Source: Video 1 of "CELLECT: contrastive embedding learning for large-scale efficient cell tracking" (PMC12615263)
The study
The authors train a neural network (CELLECT) on a public C. elegans embryo dataset with only cell centres annotated, then apply it without retraining to other live-imaging data, including immune cells in mice.

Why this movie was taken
It illustrates two intermediate outputs of the network on membrane-labelled cells, a kind of label not used in training. Left: the neutrophil image (magenta). Middle: the confidence map (cyan), the computed probability that each voxel is a cell centre. Right: the map from an added network branch, the center enhancement network, coloured by probability from 0 (blue) to 1 (red). The middle and right panels are computed, not fluorescence. The neutrophils are probably those of the paper's mouse spleen experiment (anti-Ly6G PE-Cy5 antibody, two-photon synthetic aperture microscopy, GFP-expressing Streptococcus pneumoniae injected beforehand; bacteria not shown), but the caption does not state the tissue. The time bar runs from 0 to 2.2 h. Scale bar 50 µm.

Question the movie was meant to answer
How do the two computed maps represent the labelled cells over time, and how do they compare with each other and with the image?

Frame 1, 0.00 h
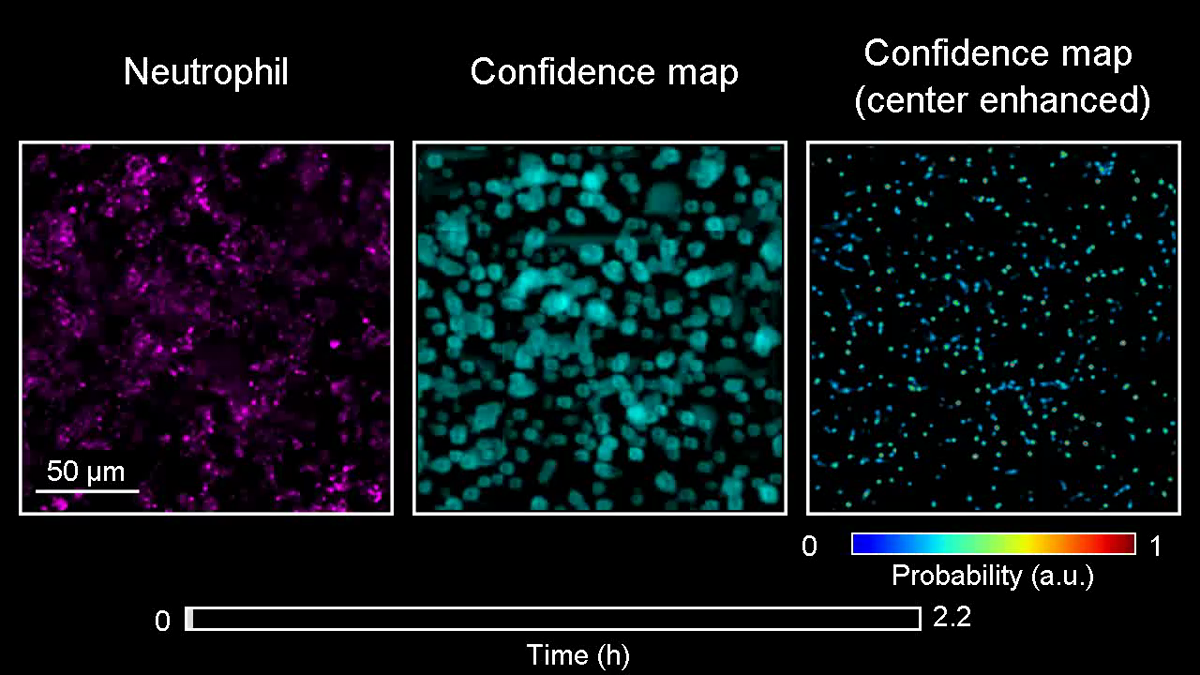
Neutrophils crowd this field of about 180 µm, marked at their surface by a membrane label. If this is the paper's spleen experiment, the label is an antibody against Ly6G, a GPI-anchored protein on mouse neutrophils, and the cells are in tissue that filters *Streptococcus pneumoniae* from blood. In other work, the spleen keeps resident red-pulp neutrophils, motile mature ones and more static immature ones, which help clear *S. pneumoniae*; after a systemic *E. coli* challenge they speed up and cluster, with the chemokine CXCL2 enlarging the clusters (PMC8089477). Swarming neutrophils elsewhere also recruit each other with LTB4 (PMC9038224).

Surface labelling makes each cell a shell with a dark interior, unlike the filled nuclei usually used for tracking, so the experiment asks whether a network can still infer one centre per cell as cells move and touch.

At the start, the neutrophils are unevenly distributed, with dense groups beside sparser areas. Some show as rings roughly 10 µm across, but many appear only as bright puncta, probably clustered or internalised antibody, or membrane fragments. The confidence map turns this patchy stain into bodies that fuse where cells crowd. Most isolated bodies are only about 4–9 µm wide, with a median near 6 µm, so a single punctum rather than a whole cell may often be scored. The center-enhanced map shrinks them to separate points, mostly of low to middle probability, so crowded signals become more distinguishable, although weak points may not all be real cells. A single frame cannot yet show migration or swarming.

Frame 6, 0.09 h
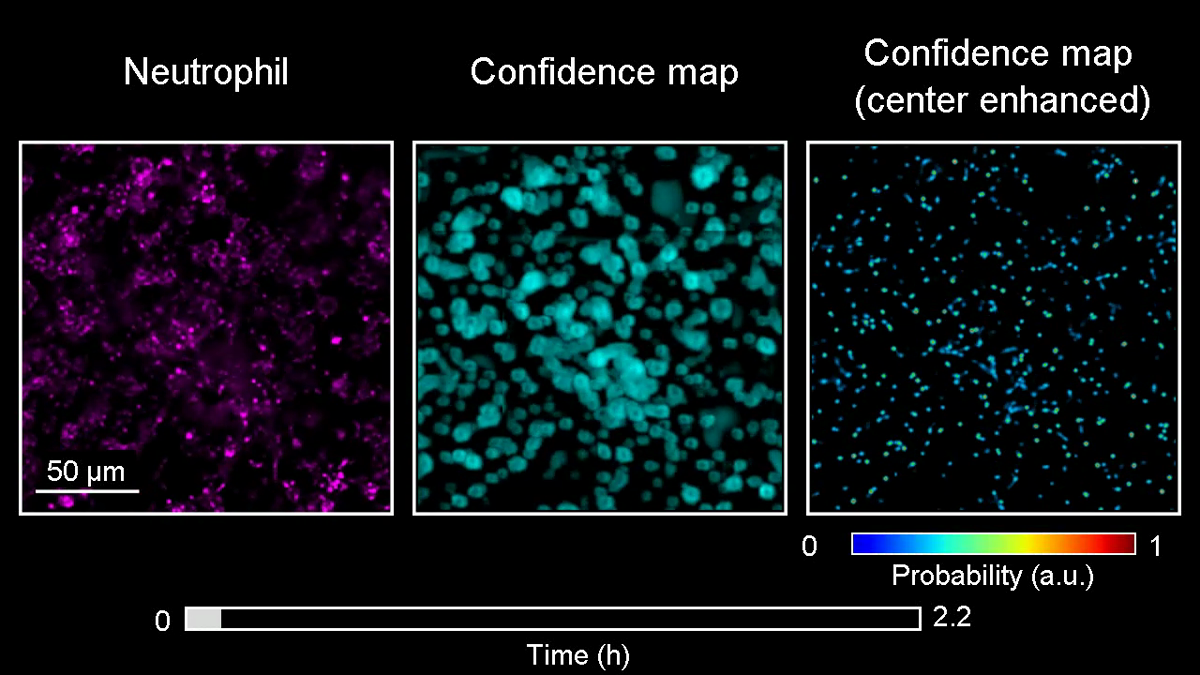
Neutrophils in the middle of the field appear to draw together over about five minutes, while many near the edges stay almost in place. The confidence map shows it best: a group above the centre and another below it become joined by fused bodies, and the lower group's bulk shifts inward by very roughly 15–20 µm. Crawling neutrophils could cover that distance, and the steadier periphery argues against drift of the whole tissue.

This could be early clustering, with cells perhaps following LTB4 or other attractants released by neighbours or damaged tissue. The membrane label gives only weak support, since its centre is diffuse and punctate, and cells entering from another depth or the network fusing indistinct shells could look similar.

The center-enhanced map still separates points inside the merged mass, though many have low probability. A broad, dim block in the upper confidence map stays put, so it is probably not a single crawling cell.

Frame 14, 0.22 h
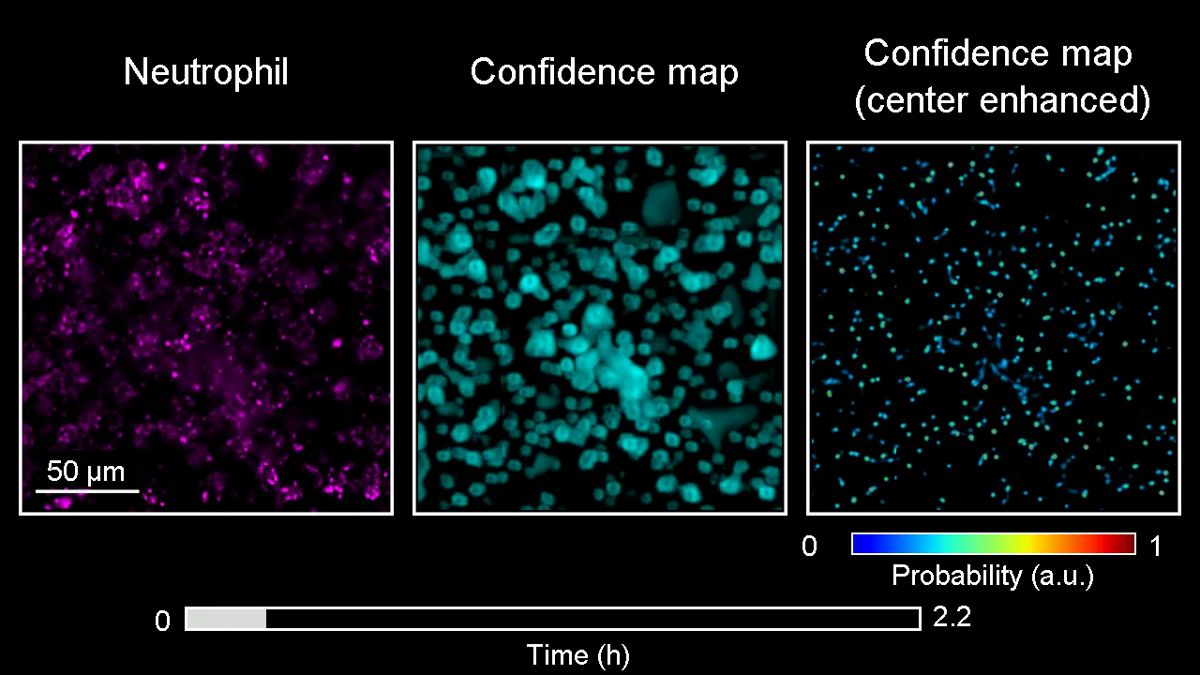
The central neutrophils pack into a tighter cluster, and the group now looks persistent. In the confidence map, loosely joined bodies condense by about 0.15 h into an elongated mass very roughly 50–60 µm long, which then mostly holds its place while its outline keeps shifting. Most peripheral cells remain separate. The space well below the mass had thinned by about 0.15 h, as if nearby cells had crawled inward, but by 0.19–0.22 h bodies and membrane label fill it again, and label just beneath the mass rises as well. More labelled cells are therefore probably reaching the region, from outside the field or another depth, which strengthens the clustering reading. In other work, LTB4 and CXCL2 relayed between neutrophils recruit such swarms and promote aggregation (PMC9038224); neither is shown here.

The membrane label in the mass stays hazy, with few clear rings, perhaps because packed membranes cannot be resolved or because fragments and shed label accumulate. The network may therefore exaggerate the fusion. The center-enhanced map still places separate points there, but with lower probability than many isolated cells, so cell counts are least certain inside the cluster.

Broad, dim patches enlarge where almost no label is present, so they are probably network errors rather than neutrophils.

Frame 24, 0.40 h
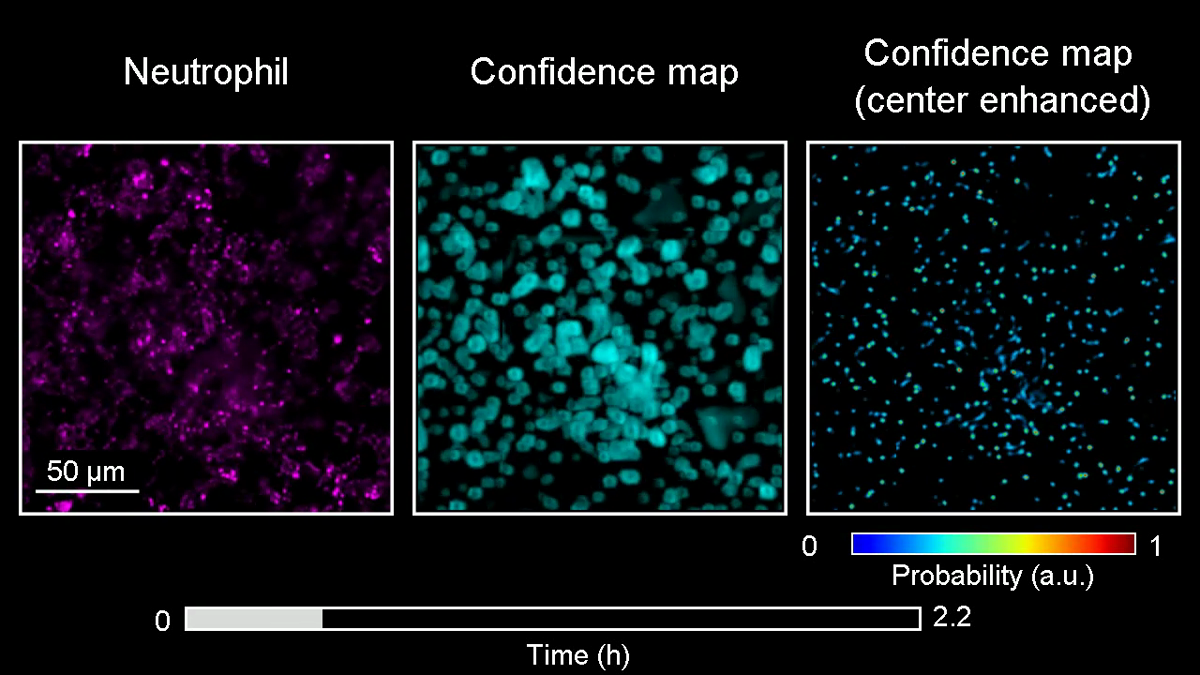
The neutrophil cluster holds its position for another eleven minutes and gathers more label, although its map outline does not keep tightening. Membrane label over the core rises by roughly a tenth to a fifth relative to the field, while neighbouring regions stay level, so labelled cells or membrane are probably still accumulating there. The core stays just below the centre of the field while its edges are continually rearranged. Small, separate bodies spread into the space just beneath it until about 0.28 h and then hold at that density, so the gathering also extends outward on that side. The number of center-enhanced points in the gathering hardly changes, so the points do not confirm added cells.

The cluster behaves like a loose gathering that cells probably join and leave, as in other work where swarming neutrophils keep crawling at the margins. Individual paths cannot be followed here, so arrivals from other depths or better separation by the network are alternatives. The membrane label shows scattered puncta around a hazy core, too indistinct to decide.

The group near the top of the field stays put, suggesting more sedentary cells. The broad, dim patches change shape, and one appears and vanishes, which supports network error.

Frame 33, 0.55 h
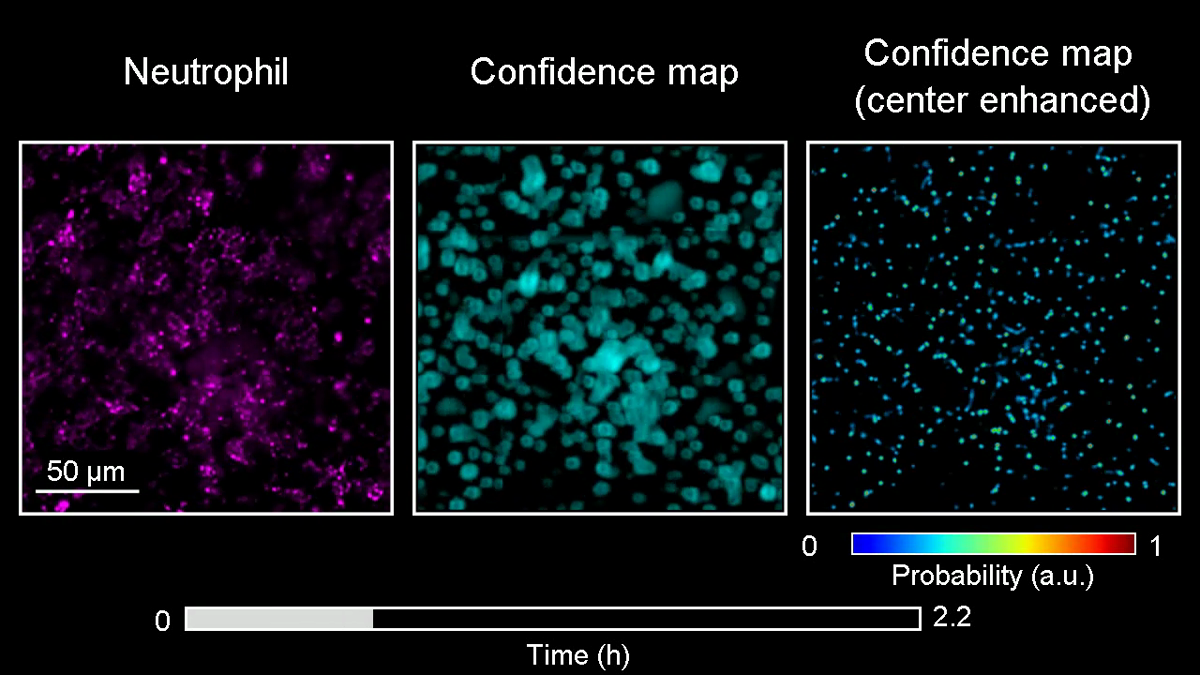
The neutrophil cluster keeps its place just below the centre of the field for another nine minutes. Membrane label there rises about another tenth relative to the field, so labelled cells or membrane are probably still collecting slowly, yet the fused area of the confidence map does not grow and the number of center-enhanced points there stays level within its fluctuation. Once the site is crowded, the maps may therefore miss further packing. The confidence-map core is rebuilt repeatedly, from a loose mass to curved strands to a more compact body, around nearly the same spot, and the membrane label stays hazy there. A stable site with changing parts suggests a local anchor, perhaps a continuing attractant source or adhesion between cells, though neither is shown. The rearrangement could be crawling within the cluster, or the network redrawing poorly resolved shells from frame to frame.

Outside it, some groups, including the one near the top, hold position. The center-enhanced points in the core are mostly low in probability, so they do not establish a cell count.

A broad, dim confidence patch beside the cluster shrinks and disappears within a few minutes, again favouring network error, while a straight, faint edge that stays fixed is probably a block-processing boundary.

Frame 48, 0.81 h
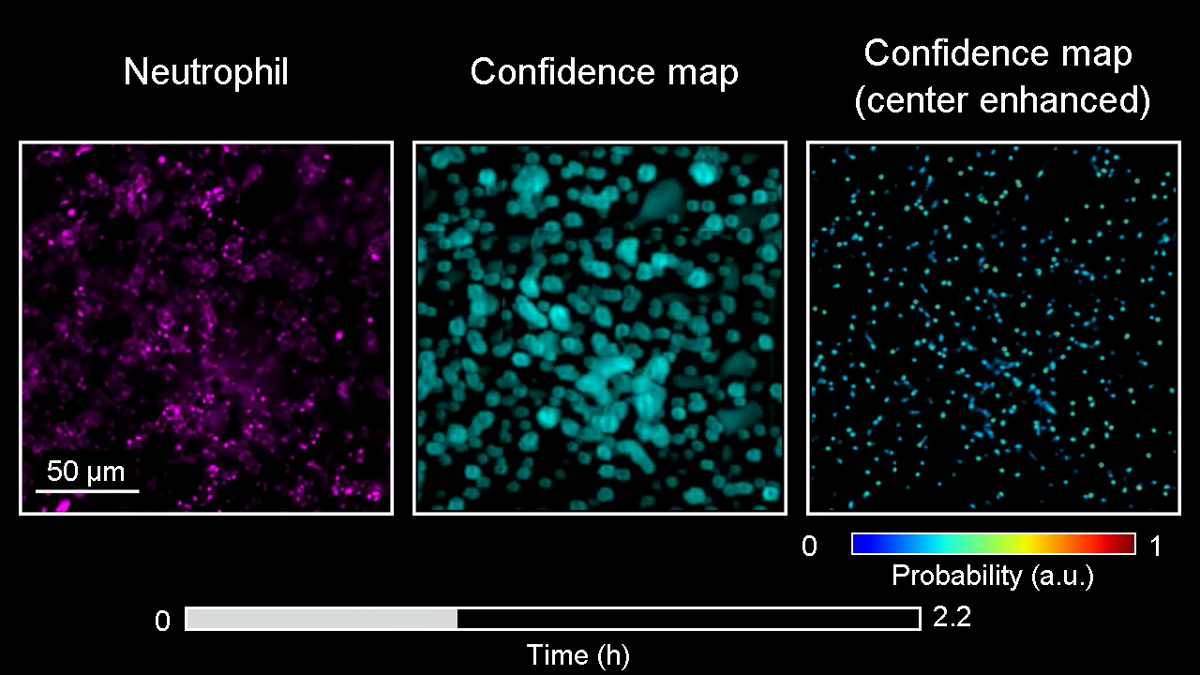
The neutrophil cluster persists for another sixteen minutes, but it loosens and partly regroups rather than growing, and the membrane label over it stays about level. A small jump of the whole field, about 1 µm sideways, passes through the image at 0.64 h and through both computed maps about one minute later. It is probably a tissue or depth movement. The delay also shows that the maps lag the displayed image by one frame, so panels at the same time are slightly out of step.

The confidence-map core is compact and partly ring-like at 0.58 h, breaks into looser lobes with gaps between about 0.69 and 0.76 h, just after the jump, then draws together again by 0.81 h as a branched mass at roughly the same site. Neutrophils probably shuffle within the cluster while something local retains them, either an attractant or adhesion, but a changed depth could also have redrawn the core. Much of the rearrangement is little larger than the change between neighbouring frames, so no regular cycle can be claimed.

The membrane label over the core remains hazy and punctate, and the center-enhanced points there stay mostly low in probability. Even the renewed compactness may therefore owe something to the network merging unclear shells.

The group near the top still holds position. Broad, dim patches now reappear to the side of the cluster where label is sparse, again looking more like false confidence than neutrophils.

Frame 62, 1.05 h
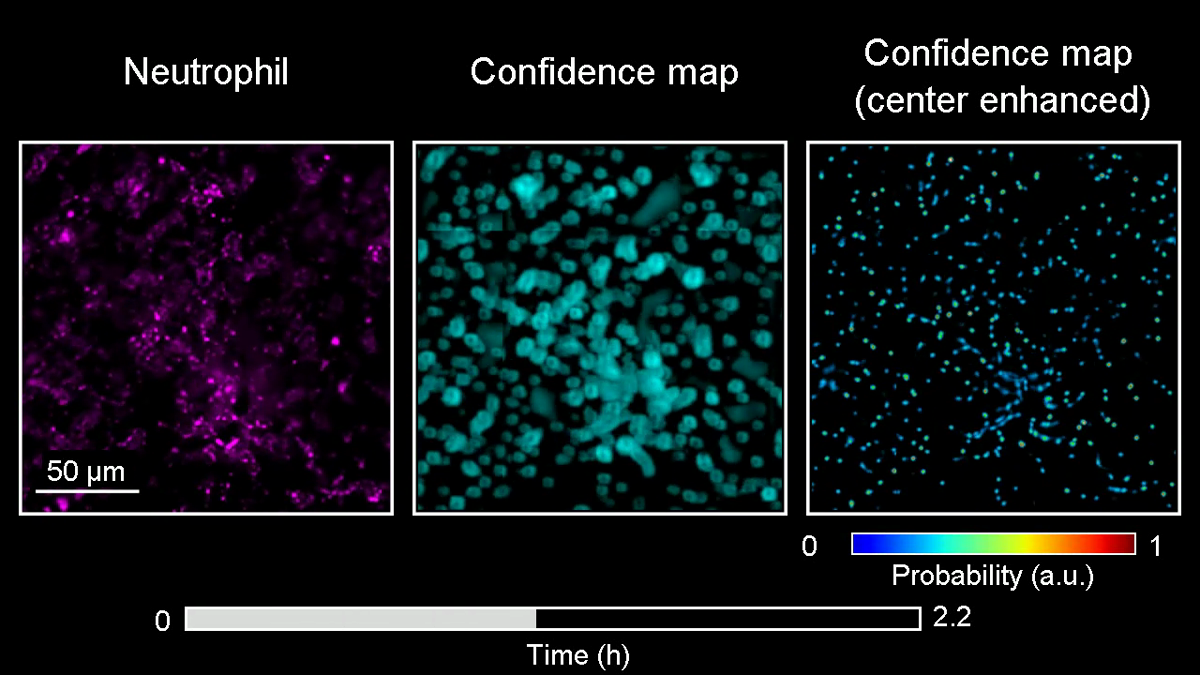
The neutrophil cluster outlasts another fourteen minutes at the same site, and the membrane label now supports it better than before. From about 0.84 h, bright puncta gather over the lower core, where the label had been mainly hazy, and they are still concentrated there at 1.05 h, with label at the site about a fifth higher relative to the field than at 0.81 h. More labelled membrane has probably collected there, through arriving cells, tighter packing or clustered antibody; a shift in depth is also possible.

The confidence-map core alternates between compact and open shapes without a steady trend, consistent with cells shuffling inside a retained group. An elongated body at its lower edge barely moves, so at least one cell, or a touching pair, seems sedentary while its neighbours rearrange.

The center-enhanced points in the core fluctuate in number without a clear rise, and by 1.05 h some are drawn into short streaks, perhaps neighbouring centres the map cannot separate. They therefore do not show whether the added label means added cells. Dim patches, one square-edged, appear beside the cluster and persist from about 0.96 h, so persistence alone does not make such a patch a cell.

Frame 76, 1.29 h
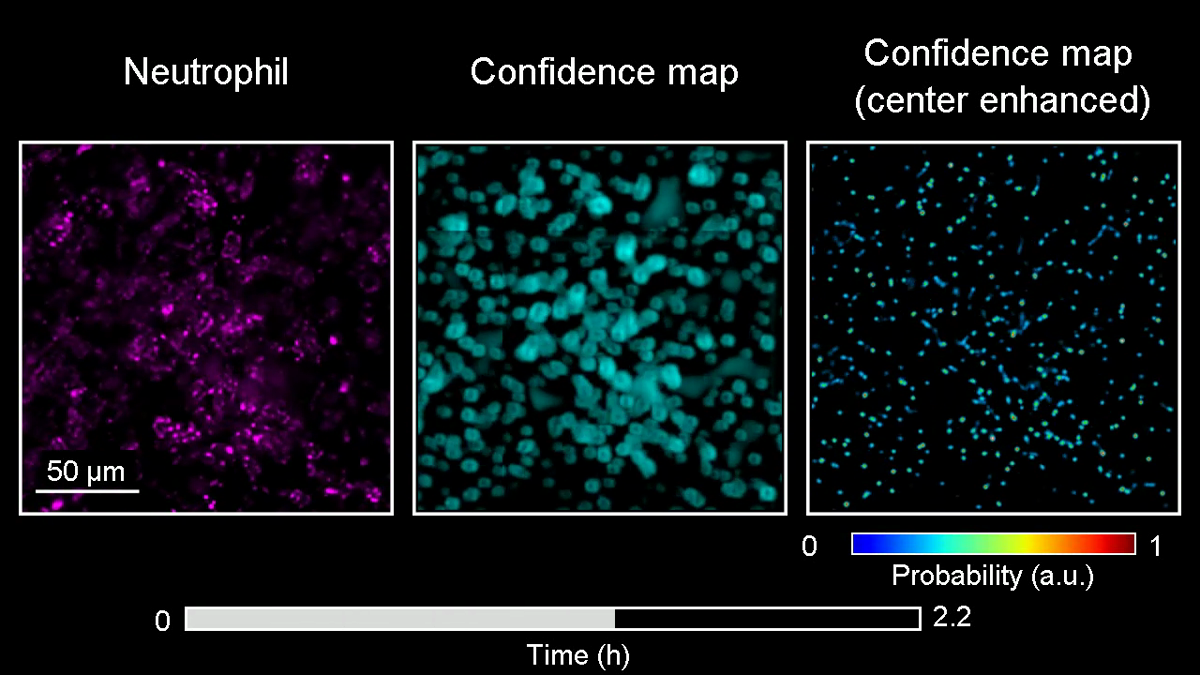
The neutrophil cluster stays at its site for another fourteen minutes but loosens, so the label concentration seen at 1.05 h was not the start of steady growth. The membrane puncta that had gathered over the lower core spread out, and by 1.29 h they lie in a patch near the middle of the field and a broader, scattered group below it. Neutrophils have probably shifted outward within the gathering or partly left it, although movement in depth or redistribution of the antibody on their surfaces could also spread the label.

The computed maps agree in part. The confidence-map core opens into lobes with gaps around 1.17 h and keeps only a small fused centre at 1.29 h, while the center-enhanced points there become less crowded, with fewer streaks. Better separation by the network may contribute.

The group near the top stays put, so the loosening looks local. A dim, elongated patch beside the core lasts from about 1.17 h without matching label, so it is probably another network error.

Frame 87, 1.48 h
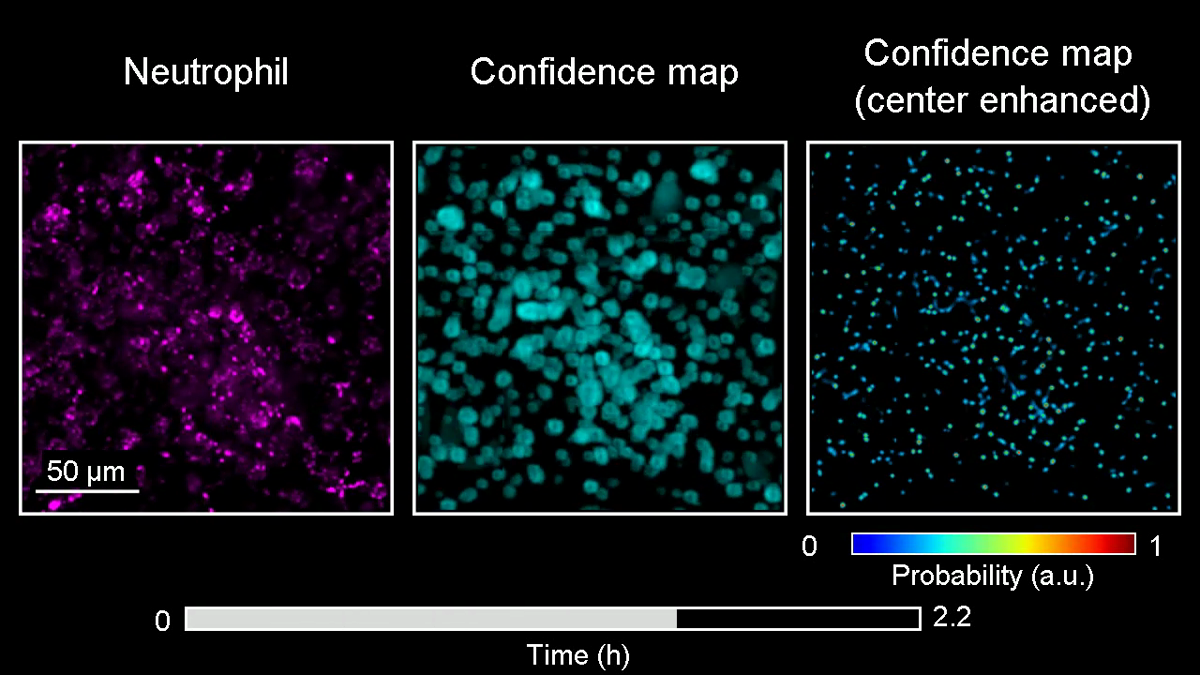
The neutrophil cluster stays loose and keeps its site until about 1.44 h, with neighbours probably still shuffling as before. Then the whole field shifts in one step. Between 1.44 and 1.46 h the membrane label jumps about 1 µm sideways, brightens by about a tenth over two frames and shows more faint rings, and both computed maps change one frame later, as expected from their delay. Much of the pattern survives, including bright groups near the top, so cells were not replaced. Because sedentary and mobile cells change together, a tissue or depth movement is more likely than crawling. Individual identities are uncertain across this step.

The confidence-map core is compact again at 1.48 h, over hazy label with puncta along its upper edge. This renewed packing comes with the step and therefore need not mean recruitment; if depth shifted, the gathering probably extends through several cell layers. Beside it, two round bodies that stood next to each other are redrawn as one elongated body, which could be the same cells cut at another depth. The center-enhanced points in the core remain crowded and mostly low in probability.

The dim, curved patch beside the core disappears in the same step, so it was probably the network's response to some stationary image feature, rather than purely random error.

